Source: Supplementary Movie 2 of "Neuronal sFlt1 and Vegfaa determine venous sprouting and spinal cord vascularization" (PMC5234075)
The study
The authors ask how neurons of the developing zebrafish spinal cord influence nearby trunk blood vessels through the growth factor Vegfaa and Flt1, a receptor that binds it and exists in membrane-bound and soluble forms. They use mutants, tissue-specific gene manipulation, cell transplantation and live confocal imaging.

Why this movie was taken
It follows endothelial cells in the trunk of a living flt1ka601 embryo (1-nucleotide deletion in exon 3, intended to remove both Flt1 forms); companion movies show heterozygous and wild-type embryos. Vessels are red (kdrl:HRAS-mCherry, membrane-targeted) and endothelial nuclei green (fli1a:nEGFP). The field includes intersegmental vessels at the level of the neural tube. Single panel. White and magenta arrowheads were added by the authors: white marks a vessel site of interest, magenta an endothelial nucleus they followed. The printed clock runs from 58:00 to 68:17 hours post fertilization (hpf) over 24 frames, about 27 min apart on average. Scale bar 20 µm.

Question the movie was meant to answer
How do the endothelial cells and their nuclei behave in the intersegmental vessels of this mutant, and does the vessel pattern change over time, and if so where?

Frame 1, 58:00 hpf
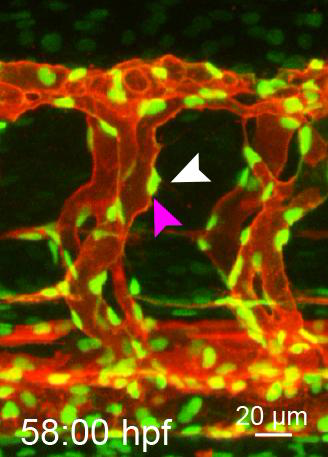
In the zebrafish trunk, intersegmental vessels (ISVs) climb between the somites and past the neural tube, linking the dorsal aorta and cardinal vein to the dorsal longitudinal anastomotic vessel (DLAV). Spinal cord neurons supply Vegfaa, which drives endothelial sprouting through Kdr receptors. Flt1 binds Vegfaa tightly but signals weakly, so it normally acts as a decoy, and the soluble form can mop up ligand outside the cell. This embryo should lack both forms, so the test is whether endothelial cells of already established ISVs resume sprouting beside the neural tube.

At 58 hpf the basic circuit is built. The membrane marker outlines broad ISVs, which appear open, joining a DLAV that already looks plexus-like, with small loops and compartments. A second, slightly offset ISV overlaps each one in projection, probably its partner on the other side of the trunk. Thin nucleated strands also run lengthwise at lower levels, the lowest perhaps near the horizontal myoseptum. Beside the neural tube, the avascular gap between neighbouring ISVs is still largely empty.

At the marked site, the followed nucleus lies in the ISV wall and bulges slightly outward. Just dorsal to it, the membrane forms one or two short points, possibly early filopodia, but no nucleated branch has left the vessel. One frame cannot show whether this cell is activated, or whether the ISV is arterial or venous.

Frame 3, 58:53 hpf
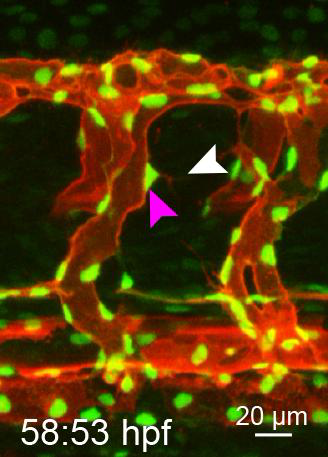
The followed endothelial cell is leaving its quiescent position in the vessel wall and starting to act like a tip cell. Its nucleus, an oval bulge at 58:00, has become a triangle pointing into the gap beside the neural tube. From that point a thin membrane process, roughly 10 µm long with a faint fork, now reaches toward the neighbouring ISV. The small points dorsal to it have smoothed away, so they were transient and not the base of this sprout.

The nucleus is probably being drawn outward by cytoskeletal pull as the cell polarises. Excess neuronal Vegfaa acting through Kdr, with no Flt1 to buffer it, would fit, but the movie does not measure ligand or signalling. The neighbouring ISV also bears fine filopodia-like processes near its lower end, so activation may not be confined to one cell.

The loss of several overlapping vessels and the upper lengthwise strand between 58:26 and 58:53 probably reflects a change in imaged depth, not regression.

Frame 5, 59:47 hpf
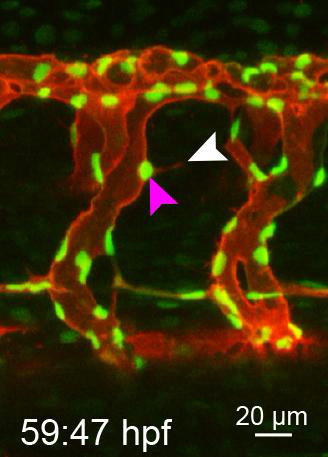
The followed endothelial cell is lengthening its process without yet leaving the ISV. The process had shortened to a few micrometres at 59:20; by 59:47 it reaches about 15 µm into the gap beside the neural tube. Meanwhile the nucleus has changed from triangular to nearly round and sits back on the vessel wall. My earlier statement that this cell was leaving the wall was therefore too strong. Outward tension on the nucleus may have eased; rounding before mitosis is possible, but no division is visible.

Exploration also starts from the opposite side. At 59:20 a thin process roughly 15 µm long points into the gap from the top of a side branch on the neighbouring ISV, but by 59:47 only a nub remains. The neighbouring ISV's lower filopodia have largely disappeared too, so these probes look transient.

At the presumed horizontal myoseptum, a nucleus on the thin strand seems to have moved dorsally onto the ISV between 59:20 and 59:47, trailing a fine link. A spike near the ISV base now appears to meet the strand too. The strand's weak kdrl signal and this stage suggest parachordal lymphatic precursors, which are known to migrate along arterial ISVs. That would be separate from the neural-tube-level sprout.

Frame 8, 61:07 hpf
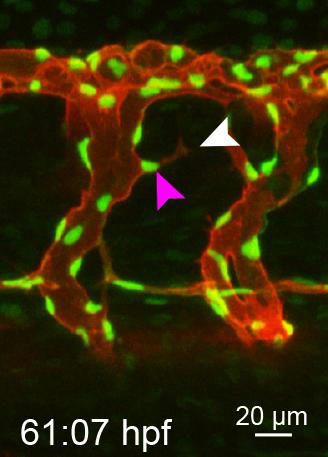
The followed endothelial cell has divided while still holding its sprout, so its rounding at 59:47 was mitotic entry rather than eased tension. At 60:14 the nuclear EGFP spills along the vessel wall and into the process, as expected when the nuclear envelope breaks down. By 60:41 two nuclei sit side by side, then separate. One daughter moves dorsally within the ISV wall; the followed one keeps the process, its nucleus pointing into the gap at 61:07. The process now reaches nearly 20 µm and ends in a changing fork, suggesting continued exploration, but it contacts no other vessel. Division thus supplies a leading cell without emptying the parent wall. In other zebrafish ISVs, tip-cell division can give daughters unequal Vegf signalling; whether that happens here is unknown.

Farther ventrally, the presumed lymphatic precursor on the ISV climbs roughly 20 µm, still linked to the strand. A second nucleus slides along that strand toward the same ISV, consistent with collective migration.

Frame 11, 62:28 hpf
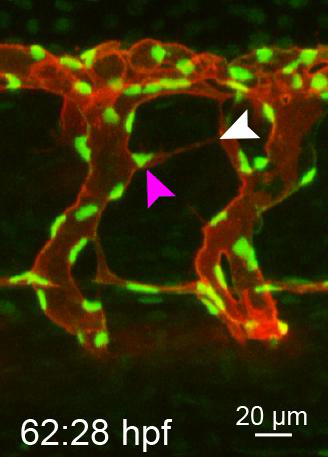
The followed endothelial cell has turned its exploratory sprout into a bridge that seems to reach the neighbouring ISV. By 61:34 the terminal fork has resolved into a single blunt process. It then grows steadily, roughly 15 µm per hour, and by 62:01–62:28 spans about 40 µm to meet the top of a side branch that rises from the neighbouring ISV and is tied to the DLAV by a thin strand. Such straight growth fits one protrusion being stabilised while its competitors retract. The contact could still be overlap in projection, and no junction marker or lumen is visible. The nucleus elongates along the process, then becomes triangular at a widening base, suggesting tension, but it has not entered the bridge.

The neighbouring ISV again holds a fine filopodium at its lower bend, so exploration there recurs, rather than simply ending as I suggested.

Ventrally, several ISV-associated nuclei shift dorsally, but the strand nucleus has moved back away from the ISV, which weakens my reading of collective migration.

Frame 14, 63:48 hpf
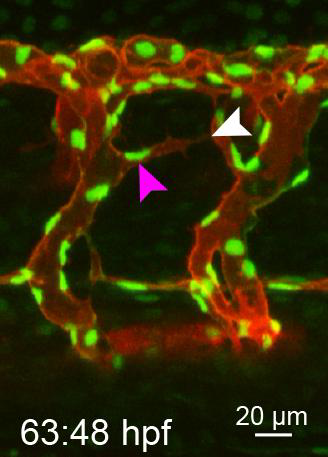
The followed endothelial cell is converting its thin bridge into a more substantial branch and starting to move its cell body into it. From 62:28 the process thickens progressively outward from its base, becoming a sheet-like stalk several micrometres wide over more than half its length, while the distal end stays thin. The nucleus changes from a triangle to a rod aligned with the branch. By 63:48 it lies in a widened neck rather than on the parent wall, though its outward movement is only a few micrometres. This fits cytoplasm and membrane being fed into an anchored process.

The tip keeps meeting the same site in every frame, which strengthens the case for real contact, probably before anastomosis. The branch still shows no clear paired walls enclosing a lumen, and short side spikes at 63:48 suggest it remains exploratory.

The neighbouring ISV's filopodium shortens to a stub again. Ventrally, one nucleus climbs along the parent ISV wall, meets its dorsal neighbour at 63:22 and overlaps it by 63:48, so endothelial rearrangement extends beyond the sprout.

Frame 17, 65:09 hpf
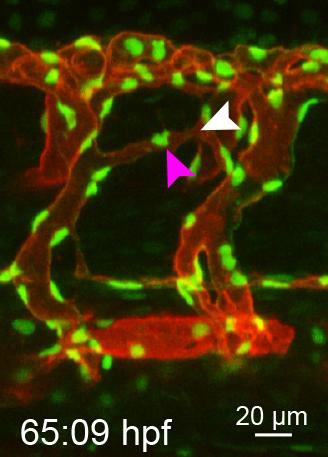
The followed endothelial cell now moves its cell body into the bridge, turning a membrane process into a nucleated branch. Its nucleus advances about 20 µm from the neck to mid-span, then changes from a rod to a compact, lobed shape at 65:09, perhaps from local tension or approaching mitosis. Meanwhile the thin distal end thickens and broadens into the neighbouring wall. Persistent contact followed by widening favours a structural connection, probably advancing anastomosis. Paired edges near the base hint at early lumen formation, but no continuous lumen or flow is shown.

The parent ISV is not being emptied: just ventral to the base, the two wall nuclei that had come to overlap by 63:48 are distinct again, so cells there are shuffling past each other rather than dividing. On the neighbouring ISV, a round nucleus becomes two-lobed, through either overlap or division.

A nucleated loop appears below the contact from 64:42, where the far-side ISV lay at 58:00–59:20. The large axial vessel and another far-side vessel behind the parent ISV brighten with it, so it is most likely that deeper vessel re-entering the imaged volume, not a new sprout.

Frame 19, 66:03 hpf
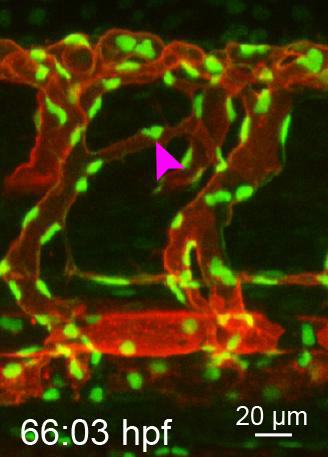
The new branch now behaves less like a sprout and more like part of the vessel network: elongation has ended, and remodelling continues along its length. Once tissue drift is allowed for, the followed nucleus stays near mid-span. Its compact, lobed form persists at 65:36, then draws out by 66:03 into a wedge with a tail pointing toward the parent ISV. No division occurs, so my suggestion of approaching mitosis loses support. The nucleus now lies along the dorsal edge, as expected if the cell flattens around an opening space. The branch is broad on both sides of it and flares into the neighbouring wall, favouring anastomosis, though flow remains untested.

On the parent ISV, the two nuclei below the base move slightly further apart along the wall. On the neighbouring ISV, nuclei regroup by about 10–15 µm, including a two-lobed one that may be dividing or overlapping, so wall cells near the connection are also rearranging.

Below the contact, more of the far-side ISV and its nuclei come into view, in step with the axial vessel and with the far-side vessel behind the parent ISV. Its nuclei lie much as they did at 58:53, so greater imaged depth, not growth, explains the change.

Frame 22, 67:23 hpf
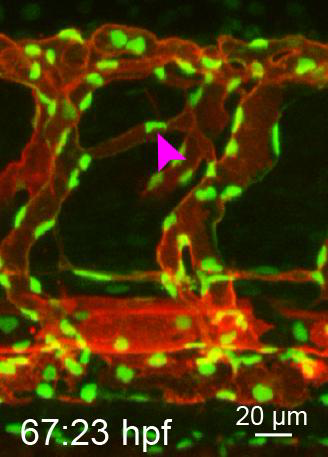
The new branch is settling as a vessel-like segment, with the followed endothelial cell flattening into its wall. The membrane marker still outlines two roughly parallel edges between the parent ISV and the nucleus, much as at 66:03, and the width holds at about 10 µm. The nucleus compacts by 66:56, then by 67:23 flattens into a thin, notched rod along the dorsal edge, about 5 µm nearer the neighbouring vessel. Nuclei are commonly pressed against the wall as a lumen opens, so this fits lumen formation. The centre is hardly dimmer than the edges, however, so an open lumen, flow and continuity through the narrower distal part remain unproven.

The branch is not fully quiescent. A fine process between the region of the nucleus and the DLAV, barely visible at 66:03, becomes distinct, probably a new exploratory filopodium.

Below the contact, the nucleated structure seems to end blindly, as the far-side ISV did at 58:53 when the imaged depth cut across it, so it need not be a sprout. The two-lobed nucleus on the neighbouring ISV never separates, which weakens my suggestion of division.

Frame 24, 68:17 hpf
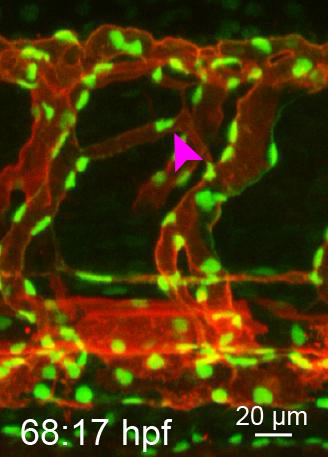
The new branch is now being remodelled as an established connection, with the followed endothelial cell migrating along it toward the neighbouring vessel. Allowing for tissue drift, its nucleus advances about 6–7 µm and lies close to the junction, leaving a fairly even, paired-edged stretch behind it. The receiving segment slims into a taper toward the neighbouring ISV and a fine strand toward the DLAV, perhaps as cells rearrange around the junction. Flow remains untested. The fine process toward the DLAV is still present, so it has lasted about two hours, longer than most of the earlier probes.

Below the junction, slightly more of the far-side ISV's membrane shows beyond nuclei that barely move, while the far-side vessel behind the parent ISV is also revealed further ventrally. Deeper imaging explains both, so there is no good evidence for a second sprout. At the neighbouring ISV's bend, two separate nuclei converge and partly overlap.

Over ten hours, one wall cell divided, bridged two ISVs and built a nucleated branch beside the neural tube. This fits loss of Flt1 restraint, but that link needs the sibling comparisons.

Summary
Intersegmental vessels (ISVs) run past the spinal cord, whose neurons supply Vegfaa. Flt1 normally limits how much of it reaches endothelial Kdr; here both Flt1 forms should be missing. At 58:00 hpf the ISVs and dorsal longitudinal anastomotic vessel (DLAV) are established, and the gap beside the neural tube is largely empty. By 58:53 an ISV wall cell extends a process. The cell rounds at 59:47 and divides by 60:41 without retracting it: one daughter stays in the parent wall, the other leads. The process reaches a side branch of the neighbouring ISV at about 62:01–62:28 and thickens by 63:48. The followed nucleus then moves out to mid-span by 65:09. The branch holds a width of about 10 µm with paired edges from 66:03, suggesting but not proving a lumen, and by 68:17 the nucleus lies near the junction. A nucleated structure below the junction from 64:42 is most likely a far-side ISV returning to view, not a second sprout. One activated wall cell and its daughter thus built a branch while the parent vessel kept its nuclei.

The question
The movie answers what the cells do clearly, but why only partly. In this mutant, an endothelial cell in an established ISV sprouts (58:53), divides (60:14–60:41), bridges to the neighbouring vessel (62:28) and moves its nucleus into the bridge (63:48–65:09). The vessel pattern does change: one new cross-branch forms at neural tube level, ventral to the DLAV (compare 58:00 with 66:03 and 68:17). Anastomosis and lumen formation are likely but unproven, because neither flow nor junctions are shown. The companion movies point the same way: wild-type ISVs stay smooth at this level over the same ten hours, while a heterozygote's wall cell holds out a sprout for hours but has withdrawn it by 70:58. With one embryo of each genotype this is suggestive only, and it does not show that neuronal Vegfaa is the cause; that needs more embryos and rescue. The parent ISV's base seems to pass the aorta toward the cardinal vein, hinting at venous identity, although vessels overlap there. In another flt1 mutant lacking the soluble form, ectopic sprouts mostly leave venous ISVs (PMC5123865).

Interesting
First, the leading cell divides while keeping its process, and its daughters take different roles (59:47–61:07). Tip cells in normal ISV sprouts also keep their filopodial activity through mitosis (PMC4610218), so this may be ordinary tip-cell behaviour restarted in a mature vessel. Division may supply a branch without depleting the vessel; I am confident of the division, not of its necessity. Blocking proliferation just before sprouting, and imaging a Vegf-signalling reporter in both daughters, would test this.

Second, the bridge thickens and takes in a nucleus only after its tip meets the neighbouring vessel (62:28–65:09), whereas the heterozygote's sprout, which made no visible contact, was withdrawn. Contact may be what makes a sprout permanent; higher Vegf signalling in the mutant could explain it instead. Confidence is moderate. Ablating the receiving side branch before contact, with junction and flow imaging, would separate these.

Third, a weakly kdrl-labelled, nucleated strand persists at the presumed horizontal myoseptum, and one nucleus appears to move from it up the ISV (59:20–61:07). It may be a lymphatic precursor migrating independently of the sprout, but such cells normally use arterial ISVs, so if this ISV is venous it could be a blood endothelial cell. A prox1a or lyve1b reporter, with single-cell photoconversion, would test it.

